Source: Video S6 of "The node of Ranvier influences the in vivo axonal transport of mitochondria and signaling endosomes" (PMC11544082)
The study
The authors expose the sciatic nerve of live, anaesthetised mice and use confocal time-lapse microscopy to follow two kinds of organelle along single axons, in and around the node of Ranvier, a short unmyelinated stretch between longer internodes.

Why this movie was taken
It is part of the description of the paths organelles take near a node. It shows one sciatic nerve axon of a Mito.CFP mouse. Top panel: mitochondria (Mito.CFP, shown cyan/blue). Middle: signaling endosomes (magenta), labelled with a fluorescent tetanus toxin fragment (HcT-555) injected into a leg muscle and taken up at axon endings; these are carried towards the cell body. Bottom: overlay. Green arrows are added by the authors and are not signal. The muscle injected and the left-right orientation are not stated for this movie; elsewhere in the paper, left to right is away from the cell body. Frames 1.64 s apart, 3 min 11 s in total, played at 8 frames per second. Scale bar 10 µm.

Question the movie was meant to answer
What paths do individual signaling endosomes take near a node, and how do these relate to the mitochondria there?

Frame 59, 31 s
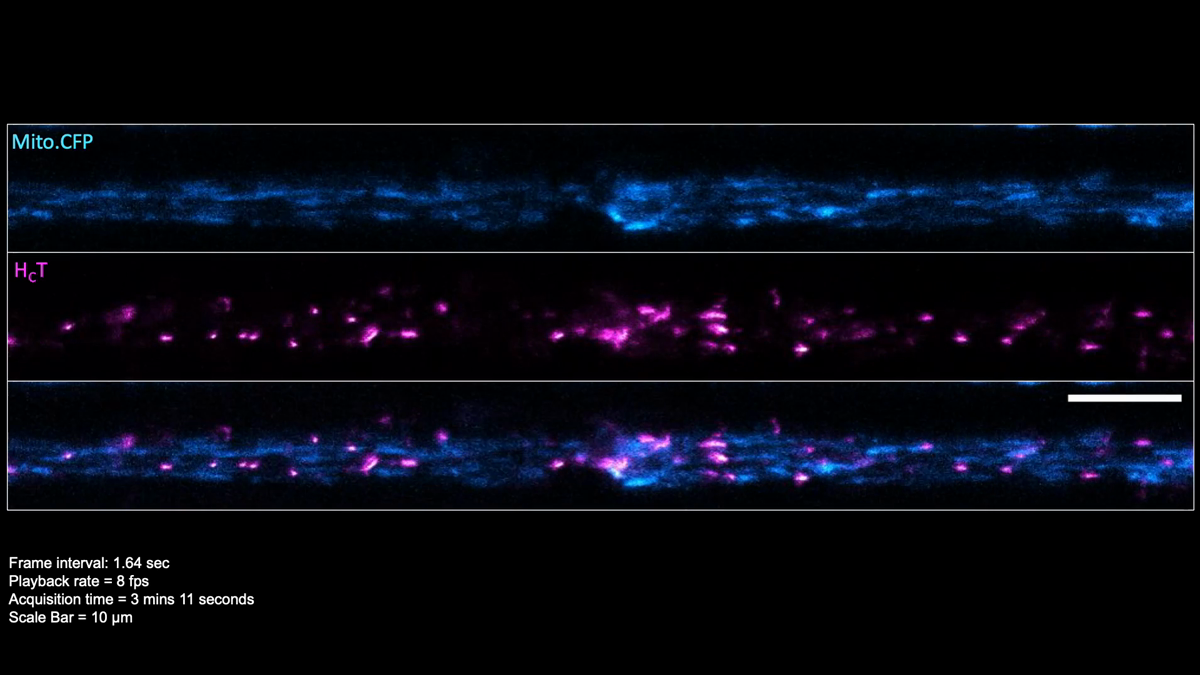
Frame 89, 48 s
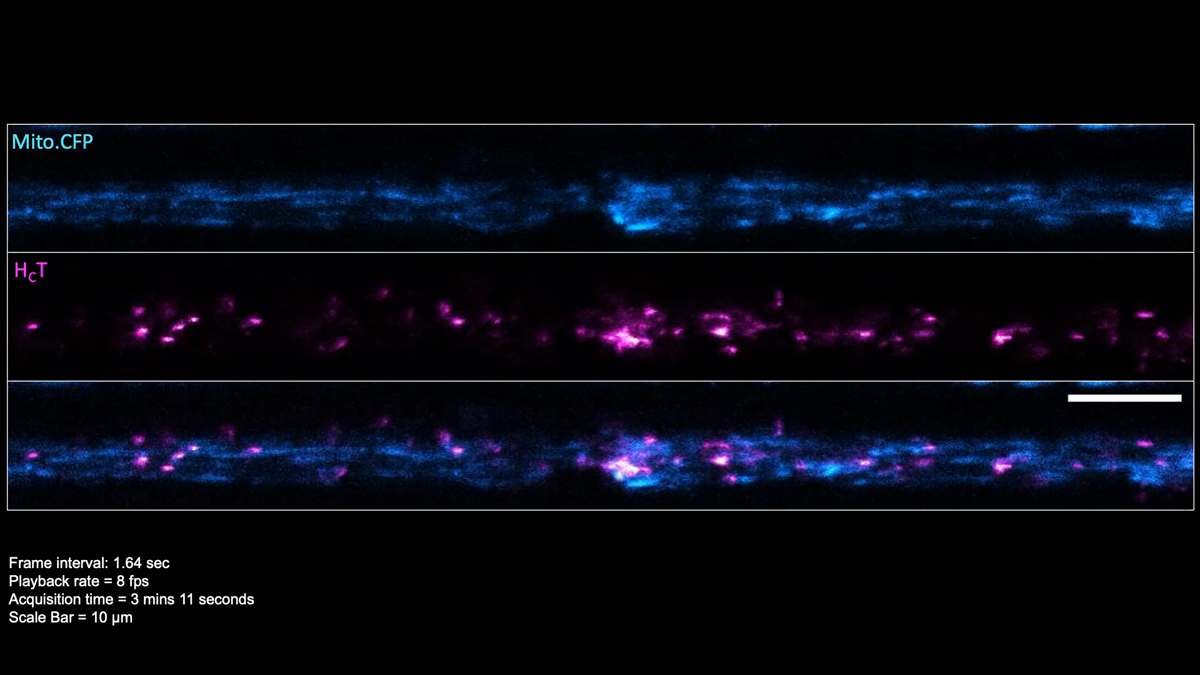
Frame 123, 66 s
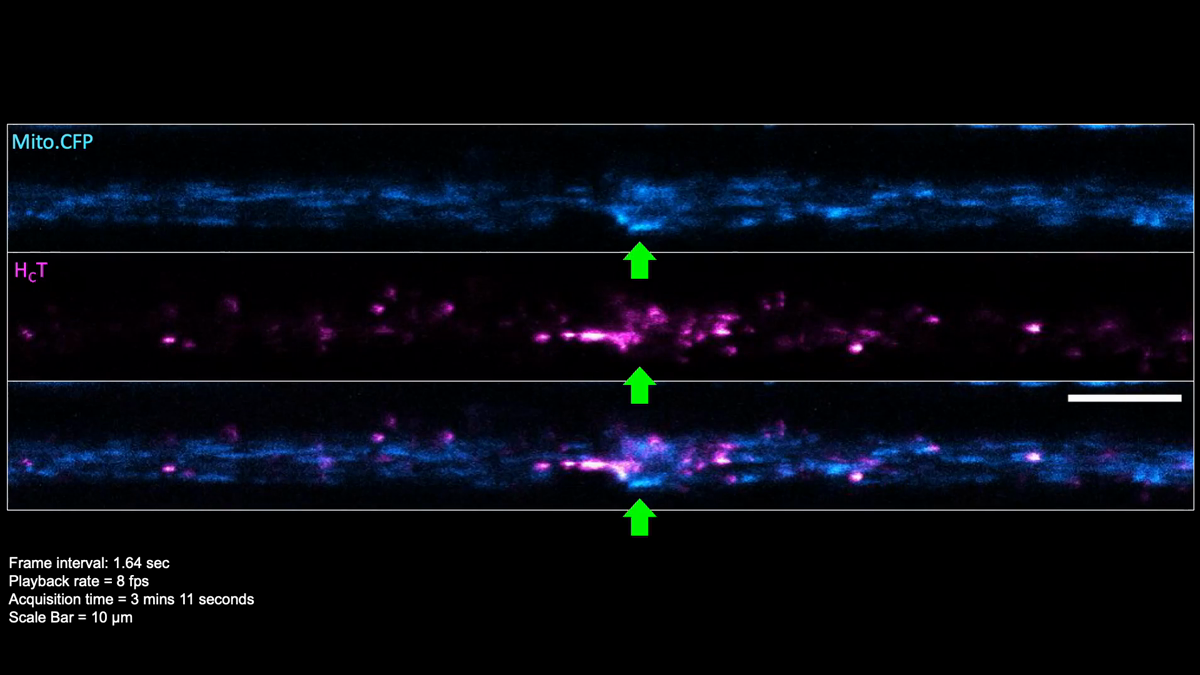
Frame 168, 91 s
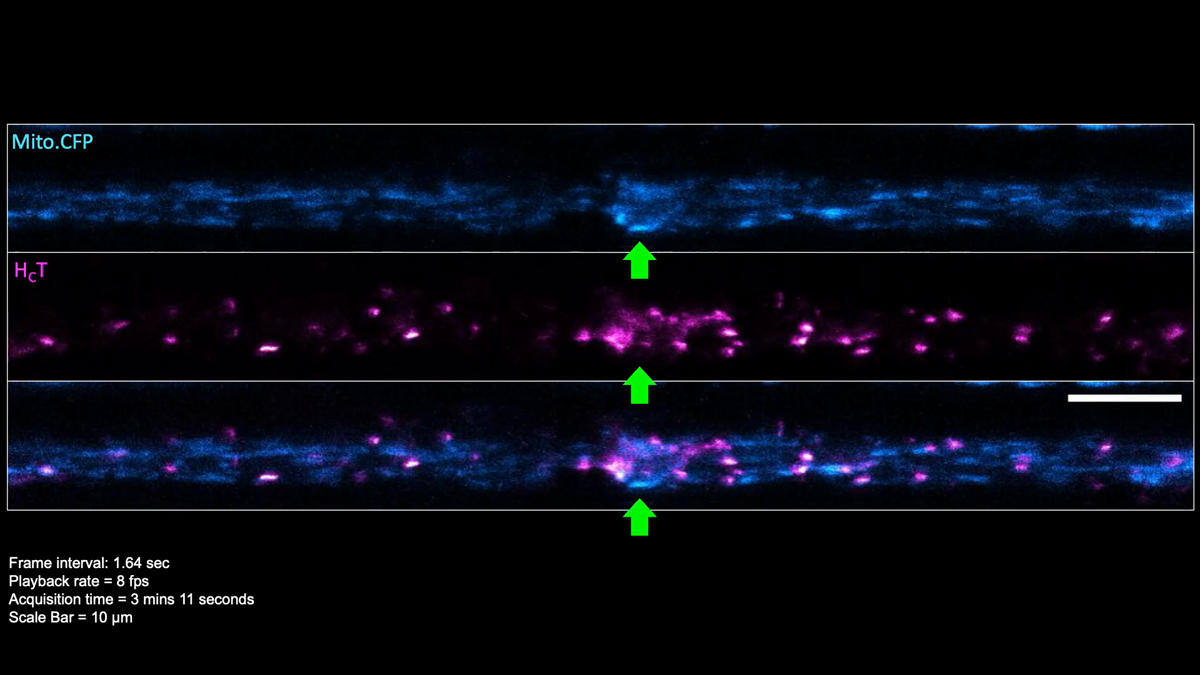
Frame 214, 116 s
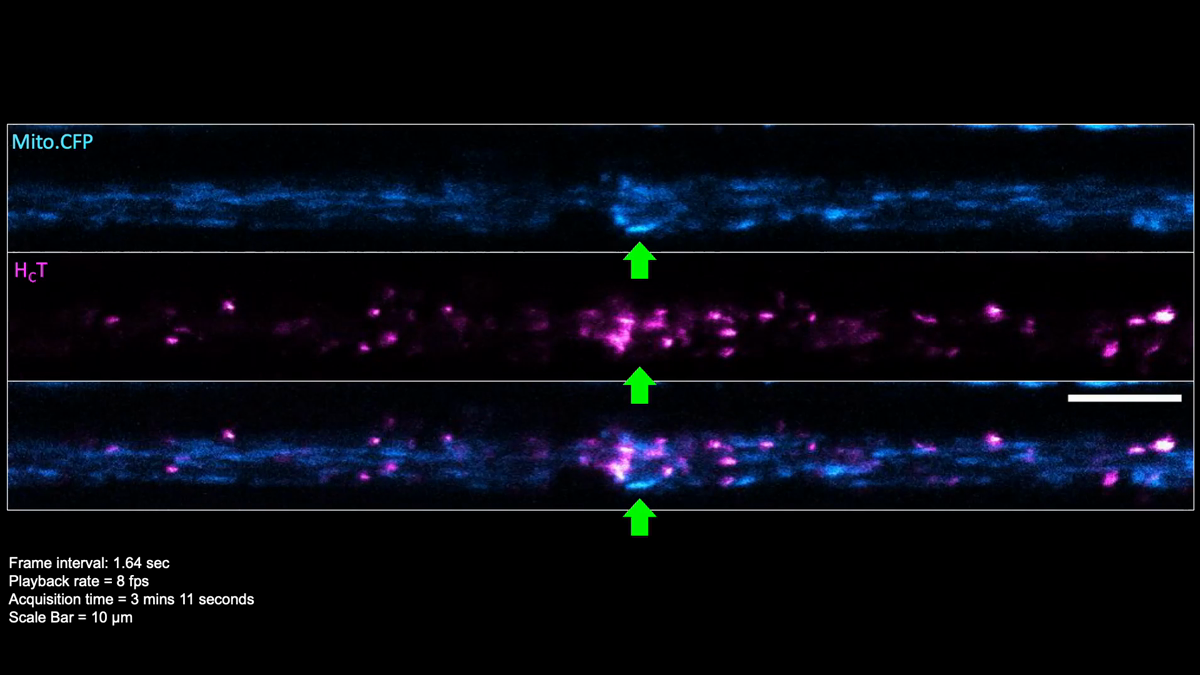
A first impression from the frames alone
A fixed transverse line where endosomes in several lanes stop abreast. Seen: two to four HcT puncta repeatedly line up across the axon at nearly the same axial position (31, 33, 38, 48, 76, 87, 116, 120, 133 s), while their number and arrangement change and other carriers pass. A track-specific obstacle would stop one lane. Stopping several lanes at one axial level suggests a structure or state spanning the axon. The site seems to lie near the distal edge of the dense Mito.CFP patch, where mitochondria resolve into separate strands. Inference: a paranode/juxtaparanode boundary, aligned microtubule ends, or the place where the axon begins to narrow. Some puncta could be long-term residents, which would exaggerate recurrence.

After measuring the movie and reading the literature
Mostly parked endosomes, not a stopping line
In this one axon, the row of endosomes that seemed to keep stopping side by side is mostly three long-lived spots near the node, present in 85, 102 and 115 of 116 time points, while other endosomes pass.

The reader saw endosomes in several lanes repeatedly stopping abreast at one level distal to a node, and proposed something spanning the axon that stops them. The row is real, but most of it is not repeated stopping.

First, the limits. The decisive test, a clean dwell map of passing carriers, could not be made: tracking gave 27 crossings of the row against 18 in a reversed-direction control. There is one axon, and the one other testable movie, S2, shows distal residents but no such row.

What is seen: after removing tripled frames and the repeated last frame and registering on mitochondria, the row resolves into three spots in three lanes, detected in 85, 102 and 115 of 116 time points against 13 and 19 at control positions, and visible as three residents in a percentile image. The upper spot is missing in 31 points, the middle one drifts and the lower one dims, so some replacement is possible. Another 0.7-1.1 puncta per frame lie beside them, perhaps slightly more than in distal windows (0.74-0.89), fewer than nearer the node.

A barrier should slow traffic there. Speed instead falls gradually, from above 2 µm/s distally to 1.1 at the row and about 0.5 at the dense patch, without a dip; the same measure finds the slow zone at the node, though it is noisy. Kymographs show bright carriers crossing. Against this, stationary correlation, dwell and slow steps are somewhat raised just on the node side of the row, and most track starts fall in the bin just distal to it. Jitter of bright residents may explain these, untested.

Why a row is also untested. Chance alignment in this crowded region is ordinary, 5-65% depending on how residents and spacing are counted. In 3 of 3 lanes the spot lies just on the node side of a stationary mitochondrial edge, matched by 1.5% of shifted positions. But the test was post hoc, shifts overlap, and only 1 of 11 other residents strongly follows while 4 strongly oppose. Contact or tethering is inference.

The source paper already reports and plots immobile endosomes 1-11 µm distal to the node and gradual slowing with distal pausing. It does not mention the row or mitochondrial ends, including in Fig. 4, made from this movie. I score this as the paper's known accumulation, with one weak lead.

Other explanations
1. A transverse obstacle or state stopping carriers in every lane (reader's reading). For: a row across three lanes, in a zone of falling speed; slightly raised stationary correlation and dwell beside it. Against: the spots persist in 85-115 of 116 points; no speed minimum; carriers cross. 8%.
2. Chance alignment of residents. For: uniform simulations give three within 5 px in 5-19%, within 8 px in 12-39%, within 12 px in 24-65%, depending on residents counted (6, 7 or 9 locally, 20 over the field give 5%, 12%, 25%); S2 has no row. Against: only the mitochondrial match, itself post hoc. About 55%, the leading account of the alignment.
3. Structural boundary (juxtaparanode, calibre step, microtubule ends) setting residents and mitochondrial ends. Mito.CFP width changes little (55, 50, 55 px at 700, 720, 740). Caspr, Kv1 and microtubule markers cannot be tested here. About 10%.
4. Artefact (splice, drift, tripled frames, label outside the axon): frames are tripled and the end repeats the start, but the spots survive registration, lie within the Mito.CFP outline, and exceed control occupancy. Under 3%; Schwann-cell label not fully excluded.
Rivals 2 and 3 compete with mitochondrial ends over why residents align; rival 1 competes with residents themselves.

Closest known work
Nearest opened: PMC11544082 (source): immobile endosomes and mitochondria accumulate just distal to the node, as averaged profiles over 16 axons. Left as new: only that in one axon three residents lie in a row, each beside a mitochondrial edge.
PMC7873188 (opened): C. elegans vesicles pause at repeated microtubule-end positions while others traverse; differs in cargo, and in different vesicles pausing briefly.
PMC6333918 (abstract in search only): Rab7a late endosomes often pause on mitochondria in retinal ganglion cell axons; no node or row in the abstract. Not opened.
PMC9718525 (search listing only): RAB7 organelle traffic in mouse cortex.

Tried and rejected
Nearest-neighbour tracking of row-crossing carriers: 27 against a null of 18, too unspecific. Mobile-signal peak at the row (25.7): ambiguous, may be resident jitter. Correlated wobble of the spots: -0.06, -0.03, -0.21, uninformative because that tracker jumped to passing carriers. Mitochondrial-end rule for all residents: fails. My earlier statement that extra puncta are no commoner than in flanking windows: withdrawn, since it assumed full occupancy; the range is 0.7-1.1 against 0.74-0.89 distally.

